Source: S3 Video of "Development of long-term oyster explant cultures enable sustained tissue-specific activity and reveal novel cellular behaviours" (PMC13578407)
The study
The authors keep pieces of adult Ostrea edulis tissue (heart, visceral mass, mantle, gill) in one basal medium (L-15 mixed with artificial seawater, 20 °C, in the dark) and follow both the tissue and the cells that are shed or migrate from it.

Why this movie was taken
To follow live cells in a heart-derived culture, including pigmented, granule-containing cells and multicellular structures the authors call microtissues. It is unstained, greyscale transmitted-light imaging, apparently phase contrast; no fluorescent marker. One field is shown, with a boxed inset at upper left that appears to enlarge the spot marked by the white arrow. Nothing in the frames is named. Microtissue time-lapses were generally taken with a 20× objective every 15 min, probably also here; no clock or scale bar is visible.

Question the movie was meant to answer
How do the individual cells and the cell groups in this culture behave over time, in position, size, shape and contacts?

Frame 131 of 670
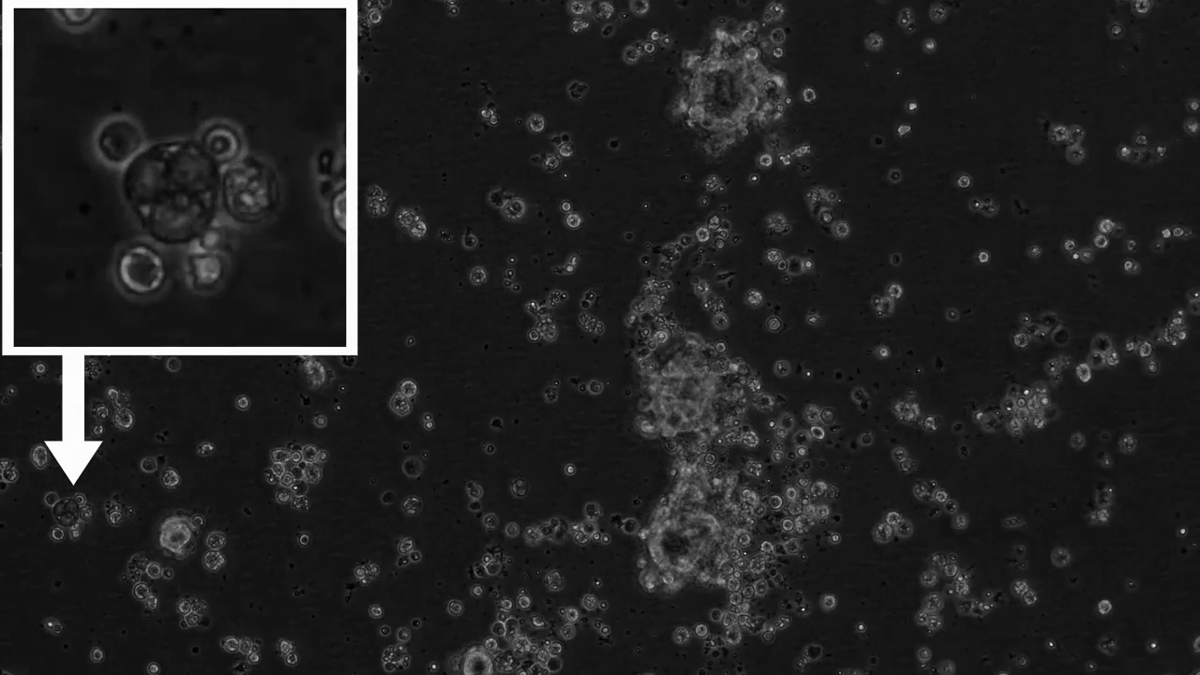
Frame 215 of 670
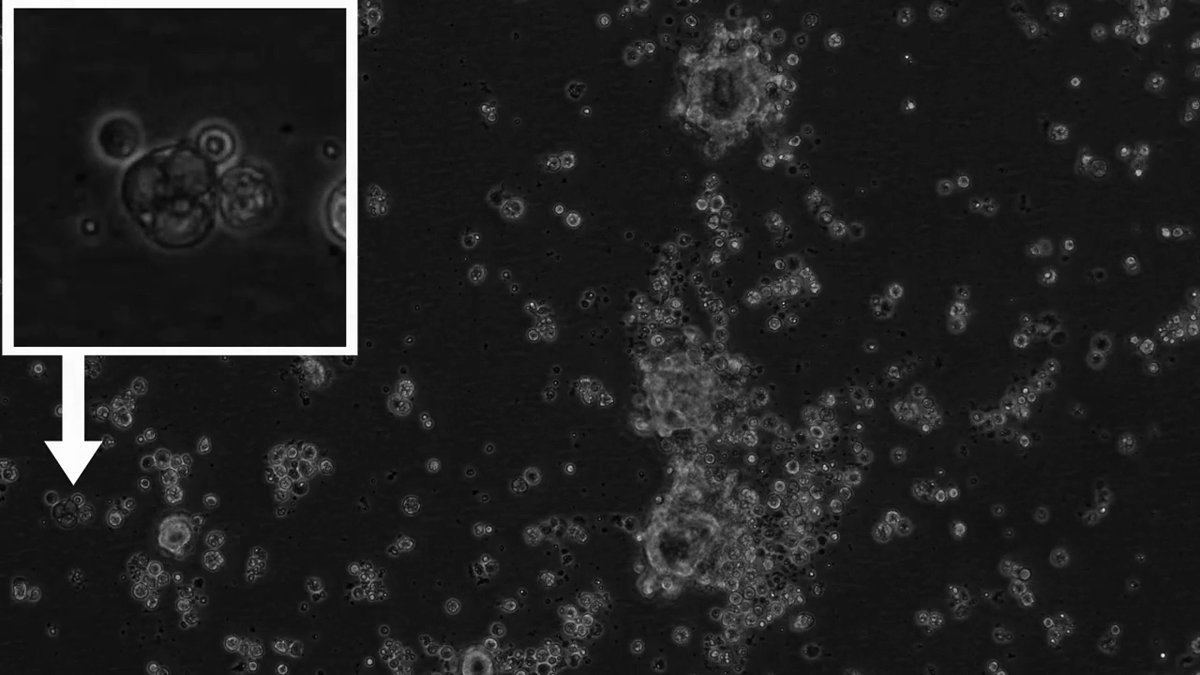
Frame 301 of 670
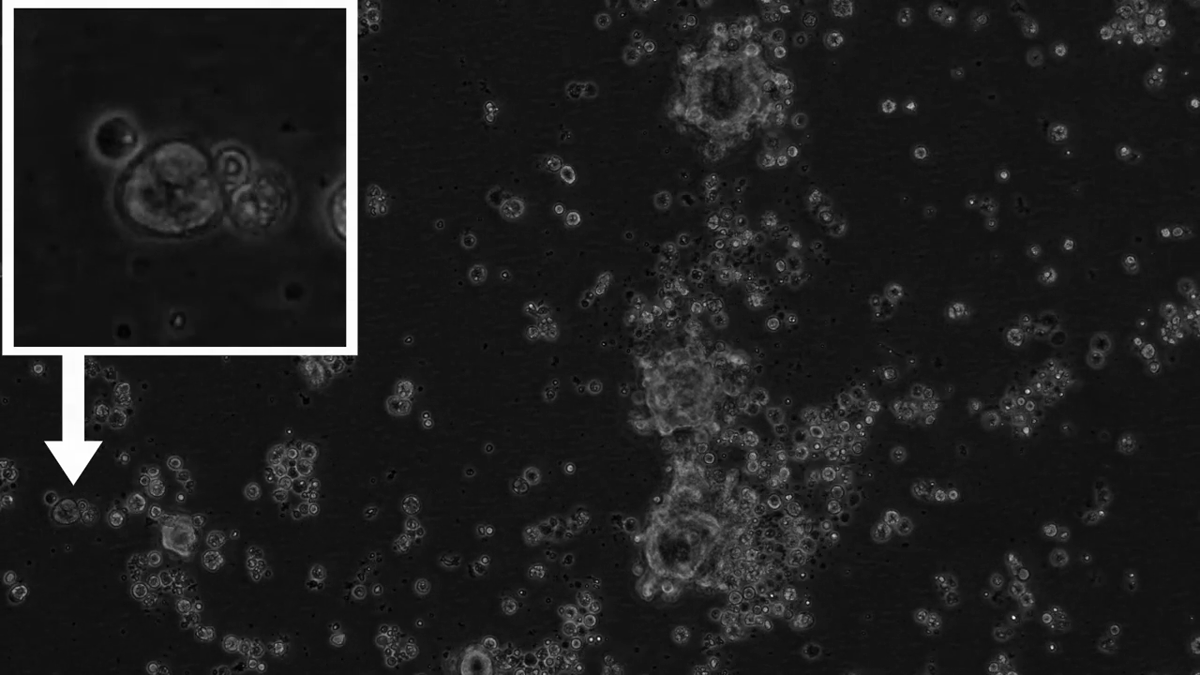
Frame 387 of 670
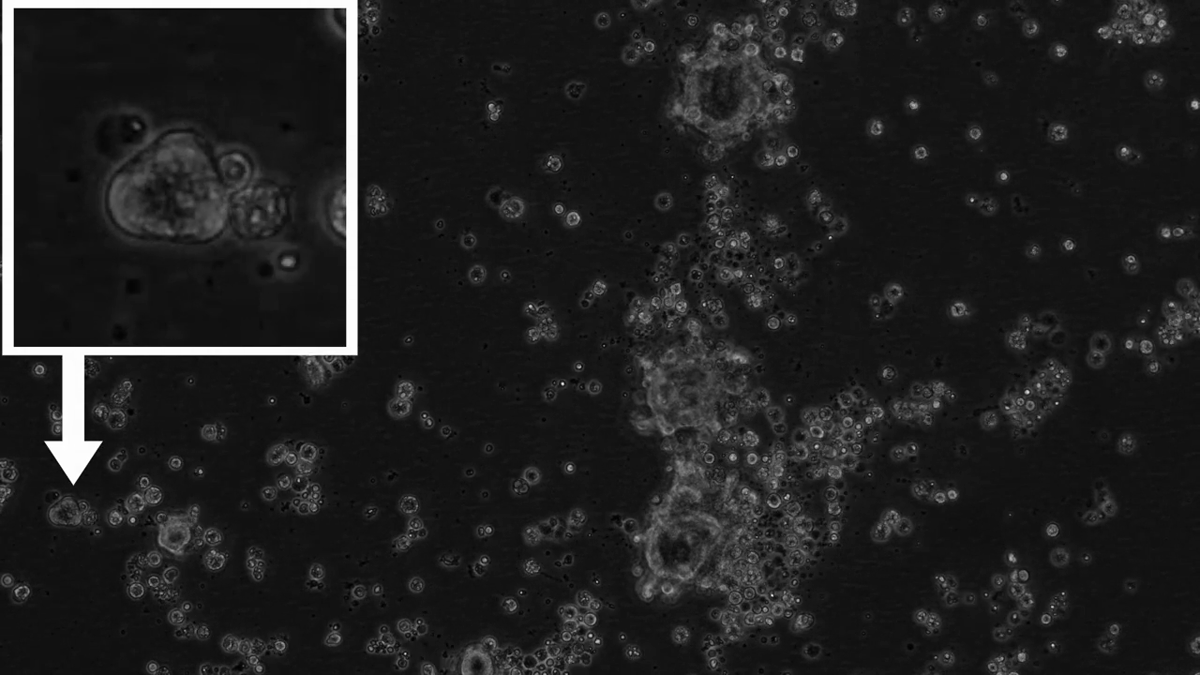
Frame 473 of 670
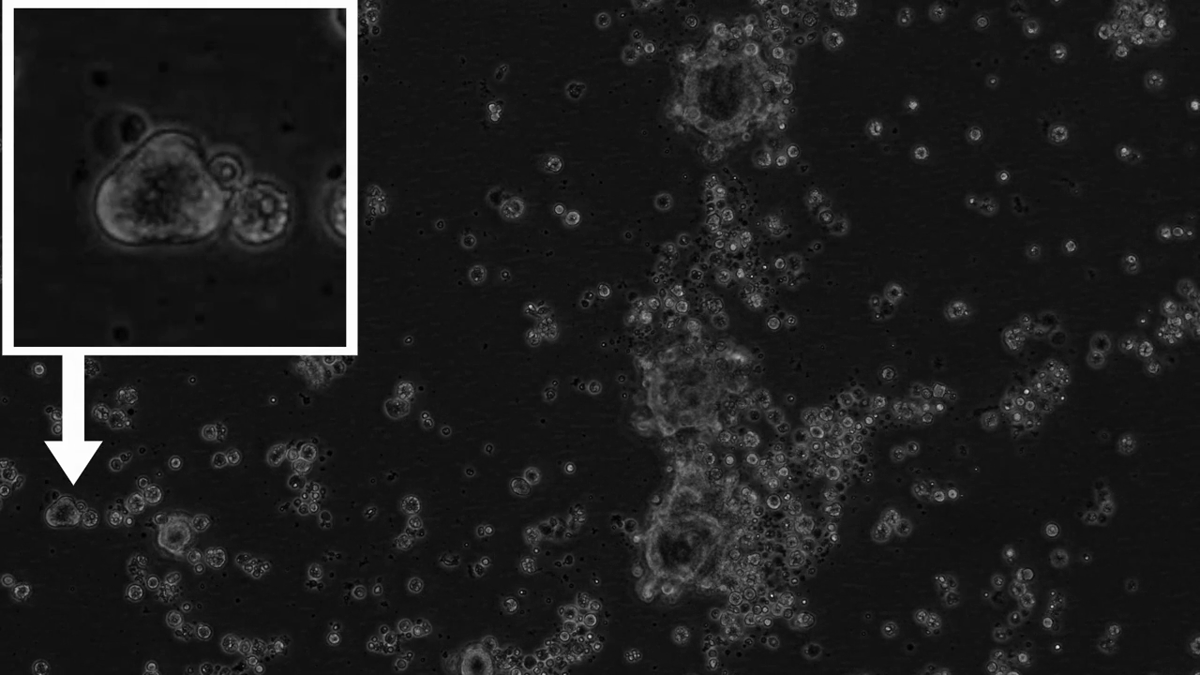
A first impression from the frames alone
A rolling, sharply compartmented sphere loses its internal walls, then becomes a larger, cornered, granular body. Seen: three main compartments with sharp dark walls persist to about frame 230. At 249 several smaller lobes and bright spots appear. By 268-301 a branched dark gap remains, and by 344-387 the interior is evenly granular and the outline is three-cornered. Per the notes, area stays steady to about 281, so wall loss comes before enlargement. Inference: this order suggests an internal programme rather than simple swelling from the start. Options are compaction of a small enclosed cell group (boundaries vanish while the outline smooths), fusion or emptying of large vacuoles followed by spreading, or successive cleavage inside a foreign protist. Some thraustochytrids are known to have sporangial cleavage and amoeboid stages. No shed wall, released spores or completed division is visible.

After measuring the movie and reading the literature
Three-part oyster-culture body blurs its partitions, then grows
In one body in an oyster heart culture (1 of 1 followed), three sharply divided compartments became hard to see as the body turned over, brightened and grew by about half in outline area, but the movie cannot show whether the partitions disappeared or were only hidden.

First, what could not be shown. No stain, z-stack, barcode or second example exists, and the one pixel test of true wall loss came out against it: the absolute depth of the dark partitions barely changes. This is 1 body in 1 movie; none of 4 other movies repeats it, and none is a fair test.

What is seen is still a marked change. Until about frame 237 the body is a dark-rimmed sphere with three rounded compartments. By frame 345 it is larger, brighter, finely granular and three-cornered. Area was steady at 7048 +/- 84 px and reached 10489 px, 1.49 times as large, at frame 387. Since each image is held for 4-6 file frames, this takes about 40 images, roughly 10 hours if the paper's 15-minute interval applies.

Two details of the first reading need correcting. The lobes and bright spots at frame 249 do not develop gradually. Between 237 and 241 the interior stops matching itself under any in-plane rotation (0.46, against at least 0.86 at every other sampled step), then turns 27 degrees. The body most probably rolled. About three compartments remain, with a bright central spot clear in two; calling these nuclei would be inference.

Nor does wall loss clearly precede enlargement. Relative to brightness, partitions fade from 0.341 at frame 245 to 0.165 at 301, but this is largely the interior brightening. Similar fading at 221-237 was fully reversed at 241. Beyond those earlier swings, brightening comes first (263), fading next (267-275) and area third (281), only a few images apart. Area is up 18% by 301, while a partition is still faintly visible. Junction wedges dim at 255 but recover. Rim and neighbour texture are mostly steady, yet sharpness around the body falls about a fifth by 341, so slight defocus remains possible.

The best account, at about 45%, is a small oyster cell group, or a host cell with cell-like bodies, that spreads within one outline. A microtissue in mmc4 holds rounded granular cells in one boundary. Hidden but persisting walls (20%), a protist (18%) and a vacuolated cell (17%) stay open. Perkinsus schizogony adds compartments and releases daughters, which is not seen; the vacuolated cell in mmc7 keeps many featureless vacuoles.

The nearest opened paper is the source itself, which cites this movie for radial expansion of structures resembling cells with multiple internal bodies, mechanism unresolved. The vanishing partitions were not found in its text as read; its figures could not be opened. This is a lead for stains and barcoding, not a demonstrated fusion, compaction or developmental programme.

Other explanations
1. Optical only, about 20%: walls persist but are hidden by turning, thickening, brightening or modest defocus. For: the roll at 237-241, the reversible dip at 221-241, flat absolute depth, falling sharpness of surroundings. Against: no roll after 245, rim gradient steady, by-eye pattern changes to fine grain.
2. Foreign protist, about 18%. For: oyster cultures can carry thraustochytrids; Perkinsus schizonts are compartmented and trophozoites reach tens of micrometres. Against: Perkinsus cleavage adds daughters and ends in release, whereas no extra compartments or release are seen to frame 669; the authors report bacteria and small ciliates, almost only in the first days. Not excluded.
3. One vacuolated host cell whose vacuoles fuse or empty, about 17%. For: granule changes occur in haemocytes of these cultures; smooth single outline. Against: the one vacuolated cell in mmc7 has many featureless vacuoles that persist (n = 1, different cell type and perhaps time scale).
4. Dying, swelling cells: not scored separately; outline stays sharp and cornered without visible lysis, but viability is untested.

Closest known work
PMC13578407 (source; opened): nearest. Same movie, apparently the same body type; reports radial expansion and multiple internal bodies. Left as new: one body's roll, brightening and loss of visible partitions, with timing.
PMC7271890 (C. gigas heart culture; opened by keyword): aggregations of rounded cells, thraustochytrid contaminants mentioned; no such transition in the passages read.
PMC7398310 (Perkinsus olseni in vitro; opened by keyword): multi-compartment schizonts, but compartments increase and merozoites are released.
PMC12221091 (Aurantiochytrium; opened by keyword): growth and division of settled cells within hours; no loss of compartments in the passages read.
PMC10768004 (insect giant haemocytes; search abstract only, not opened): haemocyte fusion elsewhere. Balakrishnan and Renault 1995 known only through the source paper.

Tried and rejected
Wall loss as an independent event well ahead of growth: not supported, since absolute valley depth is flat and normalised loss tracks brightening. Compartment count by smoothed peaks: noisy (2-6), no usable trend. Contours fail after about 361-371 in the first run and after about 413 in the second; later areas discarded. A check returned no output and was redone. File-frame timing rejected because frames are held duplicates. Searches on spheroid compaction, haemocyte syncytia, auricular brown cells and beating clusters found no closer case.

